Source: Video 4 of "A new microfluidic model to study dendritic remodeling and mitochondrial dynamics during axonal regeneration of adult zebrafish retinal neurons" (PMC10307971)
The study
The authors set up cultures of adult zebrafish retinal neurons in two-compartment microfluidic devices, to film axons, dendrites and mitochondria of single neurons before and after axons are cut. Donor fish had an optic nerve crush two days before culture.

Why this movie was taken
It records the uninjured culture at day 2 in vitro (DIV 2), before any cut in the dish. Cells come from Tg(Tru.gap43:GFP) fish; GFP under the gap43 promoter labels retinal ganglion cells (RGCs), shown in grey. Layout, inferred from the paper's device description: somatodendritic compartment with cell bodies on the left, 450 µm long microgrooves in the middle, axonal compartment on the right. Laminin and fluid-volume gradients are set up between compartments. The legend gives 30 min between images, 6 h in total; the file may hold more distinct frames than that implies. The frames carry the printed label "Axonal outgrowth (DIV 2)", but no clock or scale bar.

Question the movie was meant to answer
What do the RGC axons do over several hours at DIV 2, and where in the device?

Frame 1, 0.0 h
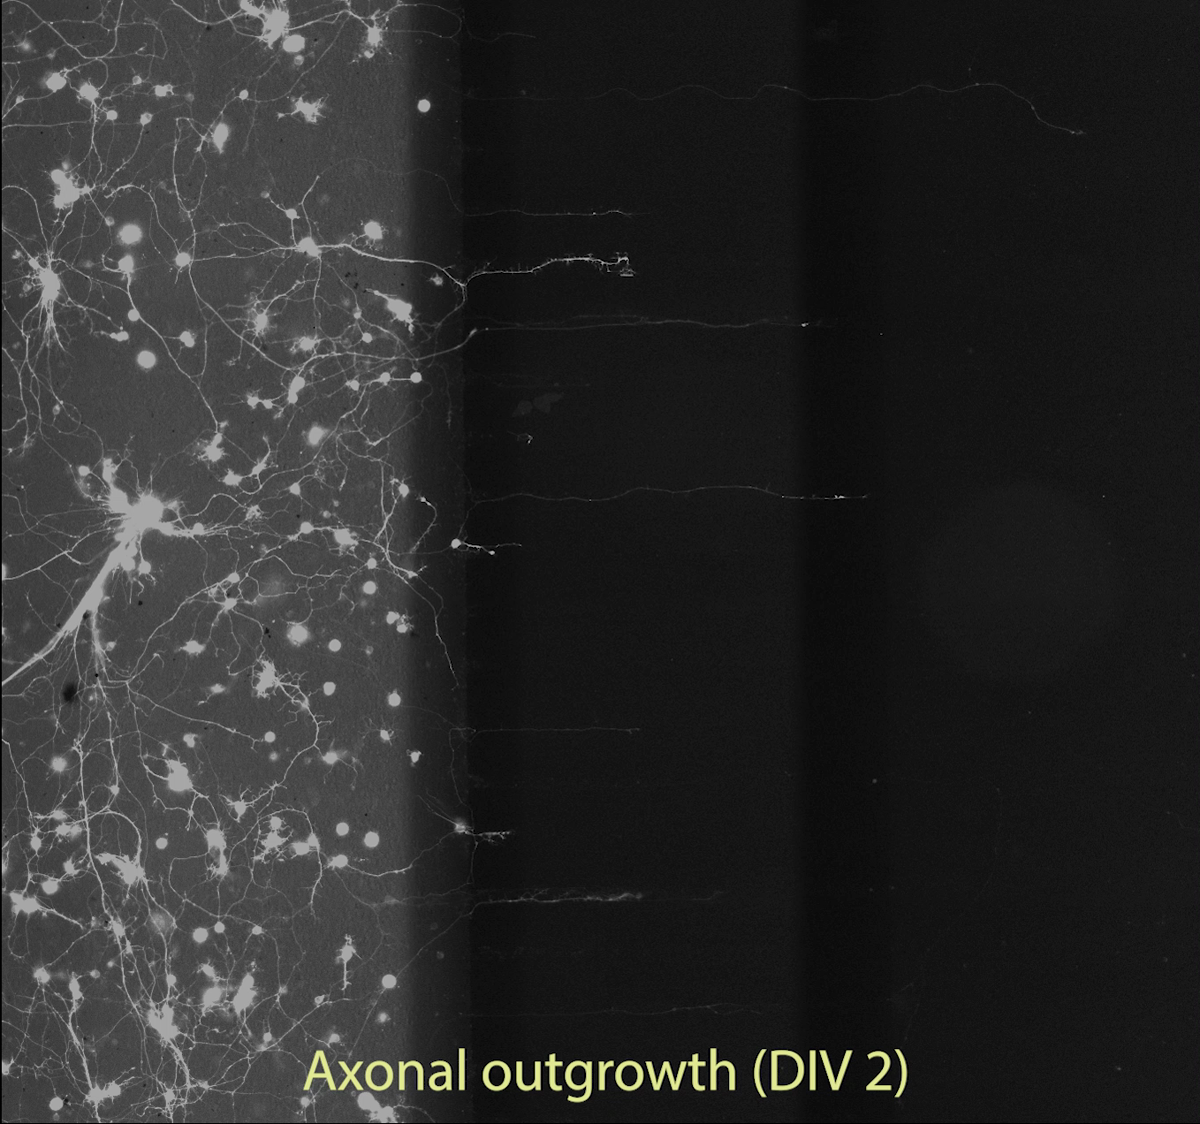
These are retinal ganglion cells (RGCs) from adult zebrafish, whose gap43 promoter drives GFP. In these fish, GFP is otherwise confined to young RGCs and is strongly induced after optic nerve crush (PMC4391235), so the label favours neurons in a growth state. The crush two days before culture probably primed that program. An axon lengthens as actin in its growth cone explores and grips laminin, microtubules advance behind it, and the soma supplies membrane and organelles. The microgrooves admit neurites but hold back cell bodies, while the laminin and fluid gradients should favour entry. The film asks how far uncut axons go, and whether they advance, pause or retract.

By DIV 2 the culture is already polarised across the device. Single and clustered somata fill the somatodendritic compartment, linked by a branching neurite mesh and a thick fascicle leaving the largest cluster; some round cells bear no visible neurite. Far fewer axons have entered the grooves. Most end partway, including one with a bright, elaborate tip that may be stalled or branching. Two have tips near the far exit. At least two extend well into the axonal compartment: a faint one heading outward, and a still fainter one that leaves its groove, turns across the compartment and arcs back toward the groove side. Thin axons hold little GFP, so others may go undetected. One frame cannot show which tips are growing.

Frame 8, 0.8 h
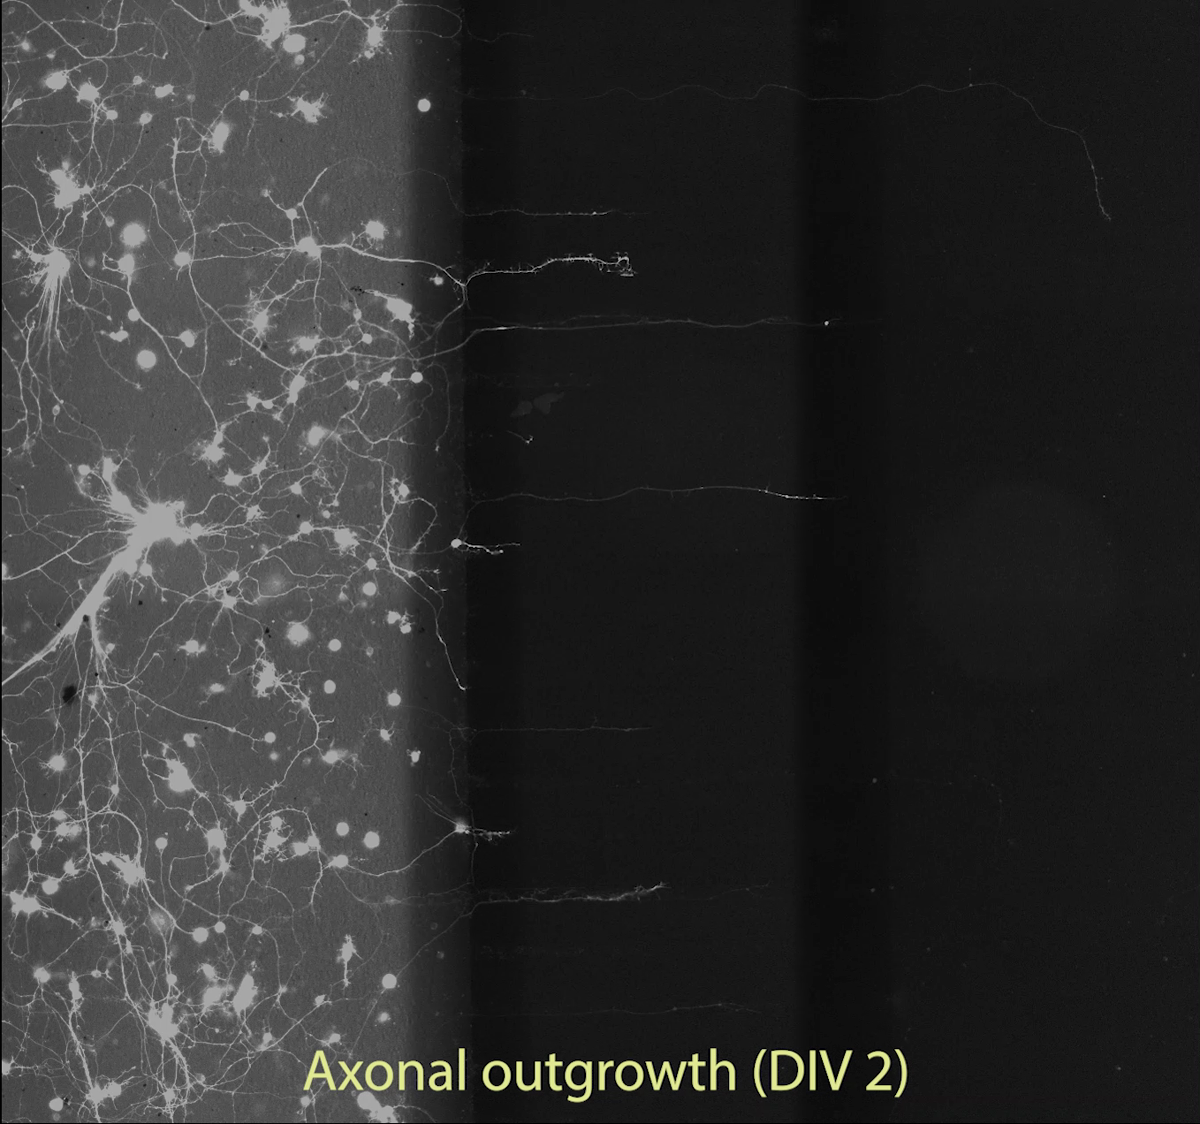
The axons are behaving independently: in about half an hour, one imaging step, some advance, two withdraw and others pause, so each growth cone is probably setting its own balance of adhesion, actin flow and microtubule advance. The leading axon in the axonal compartment grows fastest, adding roughly 100 µm (scaled to the groove length) and turning sharply to run across the compartment. Without groove walls to align it, local laminin contacts probably steer it. The faintest axon beyond the exit does the opposite: only the start of its turn remains, so its tip has probably pulled back about 200 µm or more, although so thin a process could partly have fallen below detection. Inside the grooves, the lower bundle and a faint axon beside it lengthen modestly, while one of the two axons near the exit pulls back about 25 µm and its bright distal segment shifts toward the soma. The other's bright tip creeps forward. The axon with the elaborate tip barely moves, which supports stalling over this interval.

Among the somata, the largest cluster shifts toward the grooves and a smaller cluster moves away from its trailing neurites, which straighten. Neurite tension could drive this, although active soma migration is also possible.

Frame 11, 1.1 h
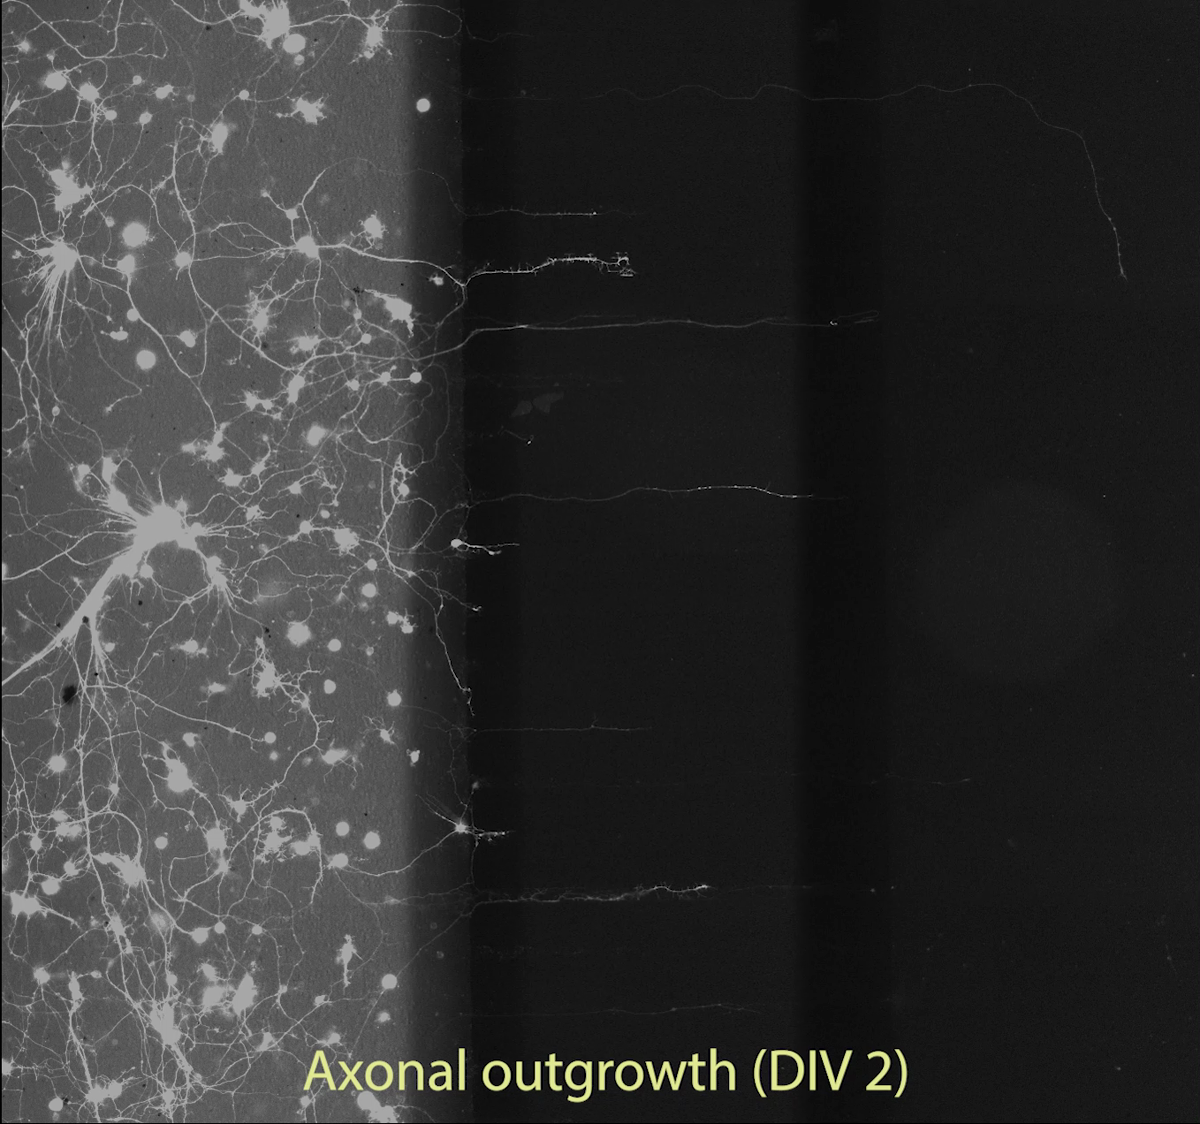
Growth and withdrawal continue side by side, and tips mostly keep their earlier behaviour, suggesting each growth cone's state lasts longer than one interval. The leading axon again grows fastest, adding roughly 65 µm across the axonal compartment. Beyond the exit, the faintest axon withdraws about 70 µm more, losing its bend entirely and leaving a straight, brighter stub, which fits retraction gathering GFP-rich membrane into a shorter process better than simple fading. In the grooves, the lower bundle's bright tip advances about 50 µm, faster than before, while the withdrawing axon's bright segment slips further toward the soma. The axon with the elaborate tip remains stalled. At the other near-exit axon, a looped process now shows ahead of the bright spot, so that spot may be a varicosity rather than the true tip.

New candidates reach the groove entrances: one axon just crosses into the groove region, and another lengthens along the boundary.

A small soma cluster moves about 20–30 µm toward the largest cluster, its trailing neurites drawn into a straighter fan. This fits neurite tension pulling somata together, though active migration remains possible.

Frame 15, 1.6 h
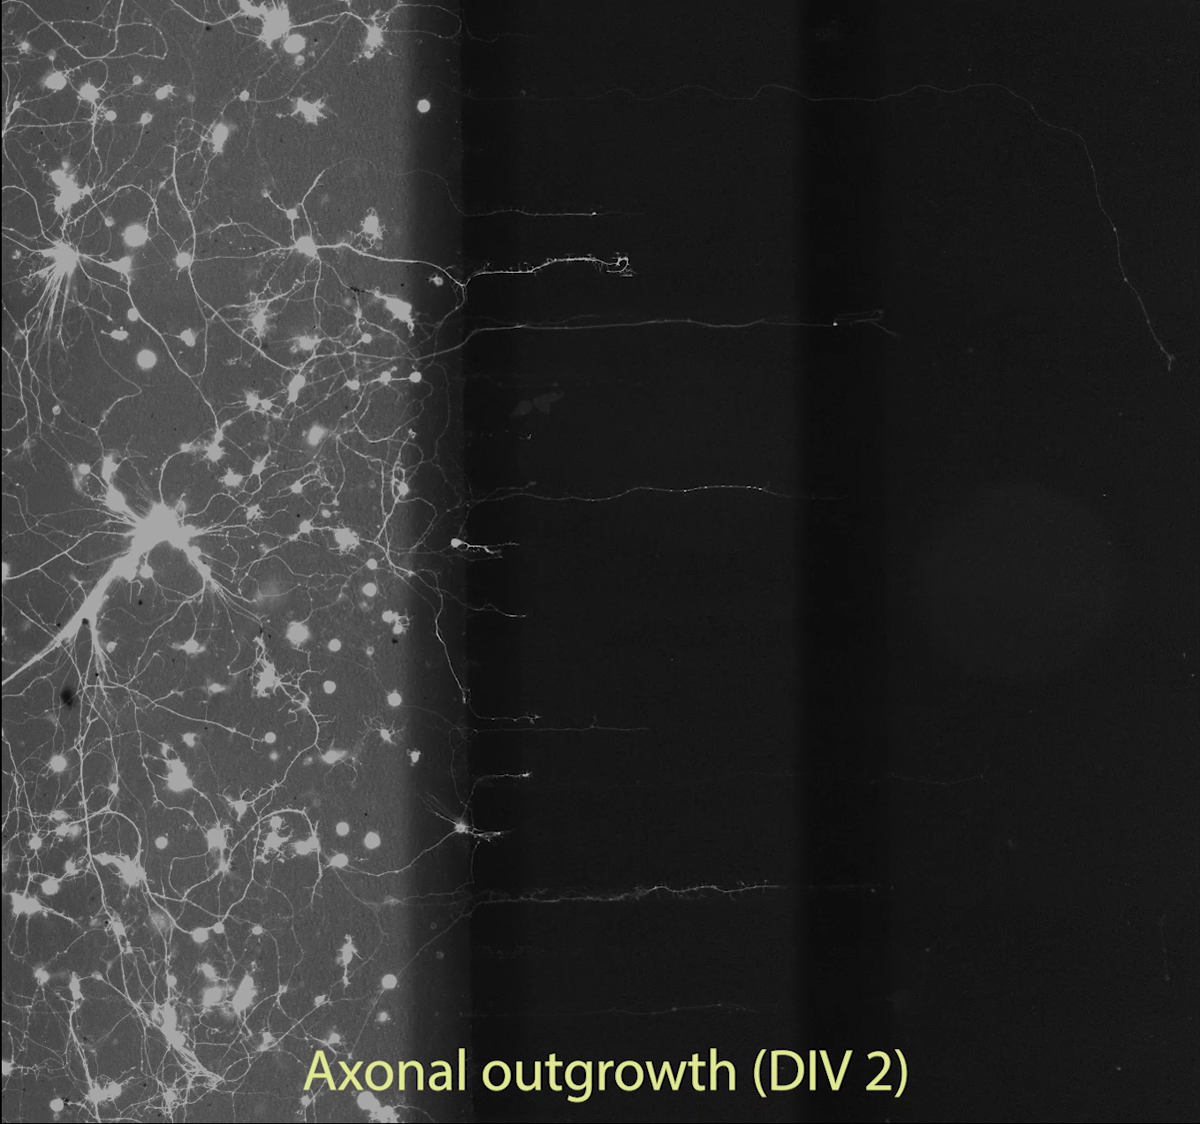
Recruitment into the grooves is now the main change. Several axons that had reached the entrances enter separate grooves, each advancing roughly 50–75 µm. The one that had been lengthening along the boundary makes a sharp turn inward, and a process from the cell at a groove mouth does the same. The groove walls probably straighten their paths, while the laminin and fluid gradients may help draw them in.

The leading axon covers about 100 µm more of the axonal compartment, and the lower bundle's tip speeds up again, to about 75 µm. The near-exit axon extends past its stationary bright spot and emerges, supporting the varicosity reading. The elaborate tip remains stalled.

I earlier called one axon withdrawing, but a faint thread persists ahead of its receding bright segment, so GFP-rich material may be moving back without full tip retraction.

The small soma cluster moves farther into the largest one, its trailing neurites stretched, again consistent with tension.

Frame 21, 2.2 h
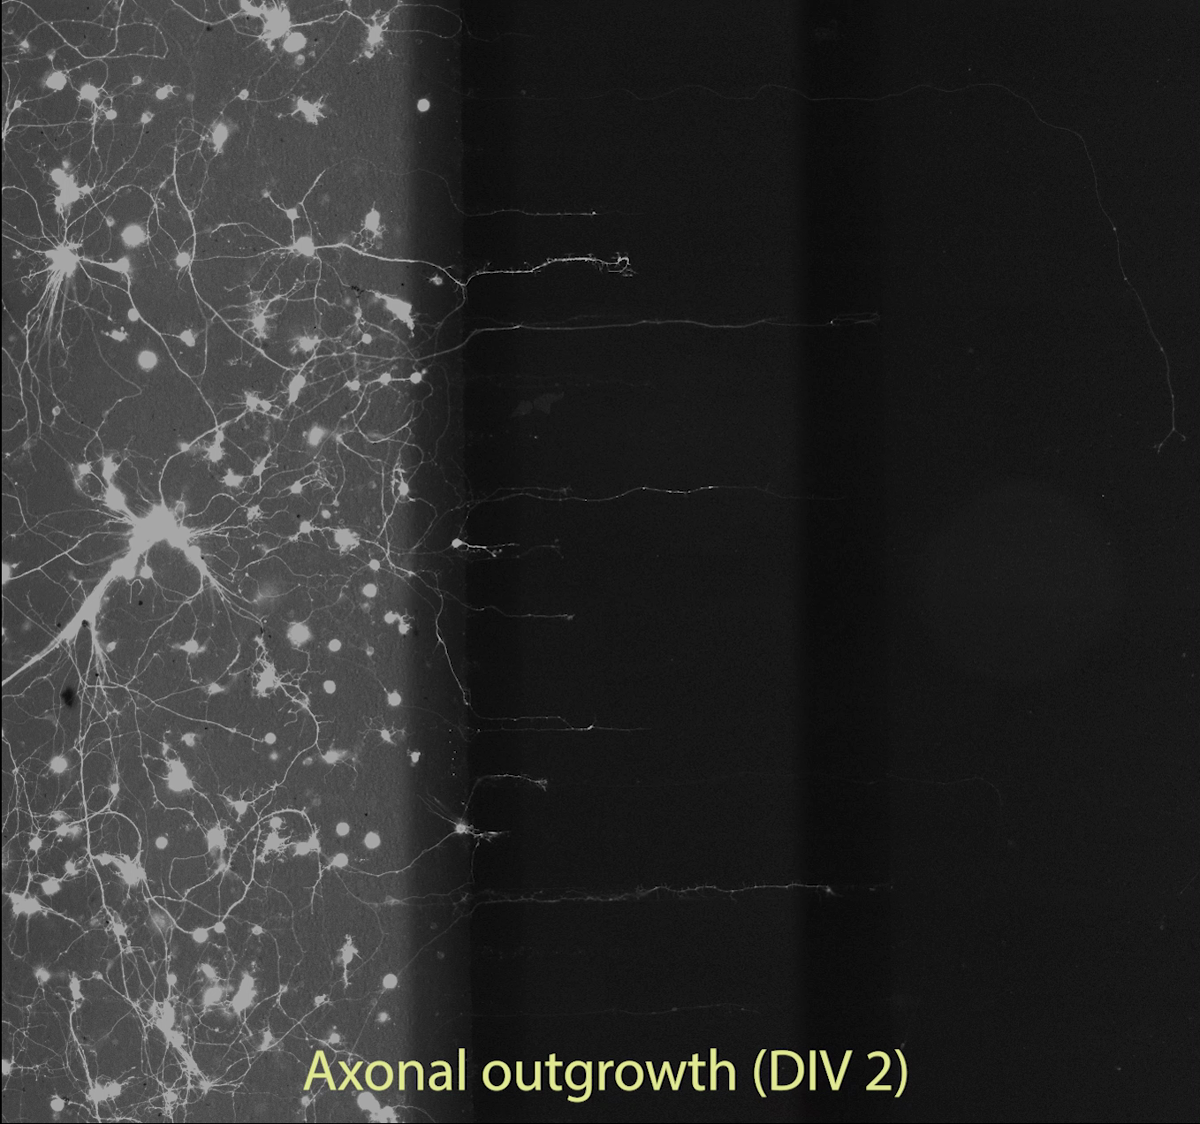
The RGC growth cones now diverge further: some drive forward while others branch, pause or pull back. In the axonal compartment, the leading axon gains roughly 90 µm and its tip splits into two short branches, probably because separate parts of the growth cone grip laminin and capture microtubules; one branch may later win. The faintest axon past the groove exit, which had withdrawn during the first hour, regrows about 40 µm and bends where it bent before. It is retracing lost ground, so residual membrane, laminin contacts or a trace too thin to see may guide it.

Inside the grooves, two recent entrants each gain about 50 µm, and one catches up along a fainter axon, perhaps using it as a substrate. A third advances less and its tip broadens, which may signal slowing. The lower bundle's bright tip moves on about 60 µm. By contrast, the near-exit axon loses its newly emerged process, so that emergence was exploratory. The receding bright segment shifts about 80 µm farther toward the soma, its largest step so far, its faint thread still ahead, and the elaborate tip remains stalled.

The large soma cluster barely moves, while a straighter neurite now links it to nearby somata, consistent with tension.

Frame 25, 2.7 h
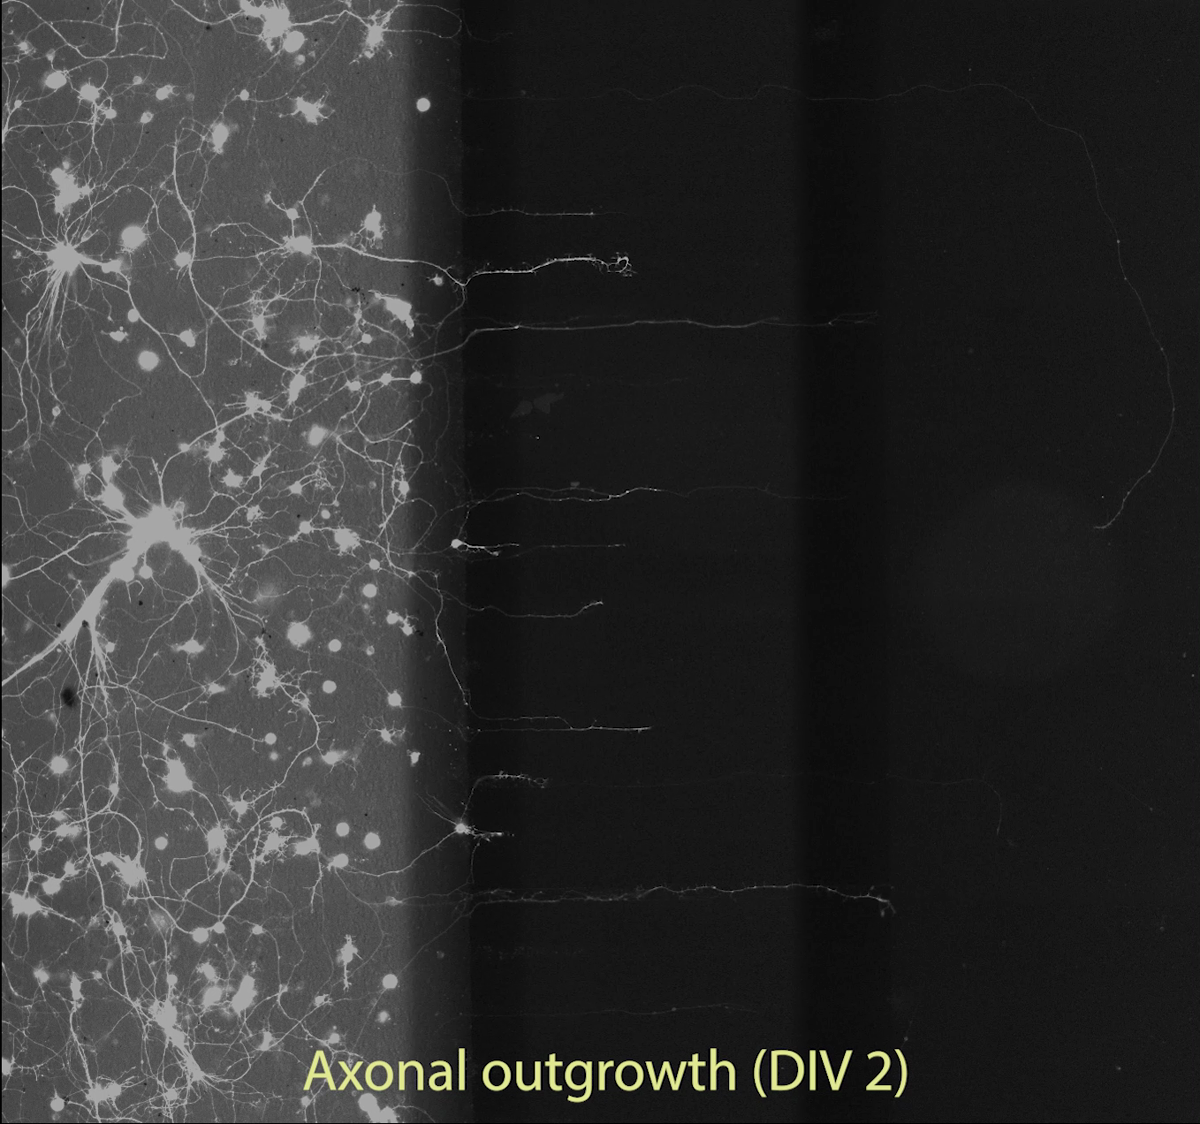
The leading RGC axon resolves its split tip: one branch is gone and the other now carries the whole shaft, curving back toward the groove side. This fits the earlier guess that one branch would win, probably as microtubules filled it and the loser withdrew. The axon gains roughly 110–130 µm, still the fastest, and its reversal suggests local contacts outweigh any compartment-wide gradient. The faintest axon beyond the exit regrows about 30 µm farther along its old bend.

In the grooves, the lower bundle's bright tip reaches the exit and splays, perhaps as it loses wall guidance. One entrant grows about 70 µm and another about 35 µm; a third's bright front advances about 65 µm to the end of the faint process beside it, consistent with following it. A fourth, in the receding axon's groove, meets and merges with that axon's shaft, another sign that axons use each other as tracks. The broad-tipped entrant has stopped, supporting slowing.

The elaborate tip only rearranges, and the receding bright segment shifts about 60 µm farther toward the soma, its faint thread still ahead. Somata barely move.

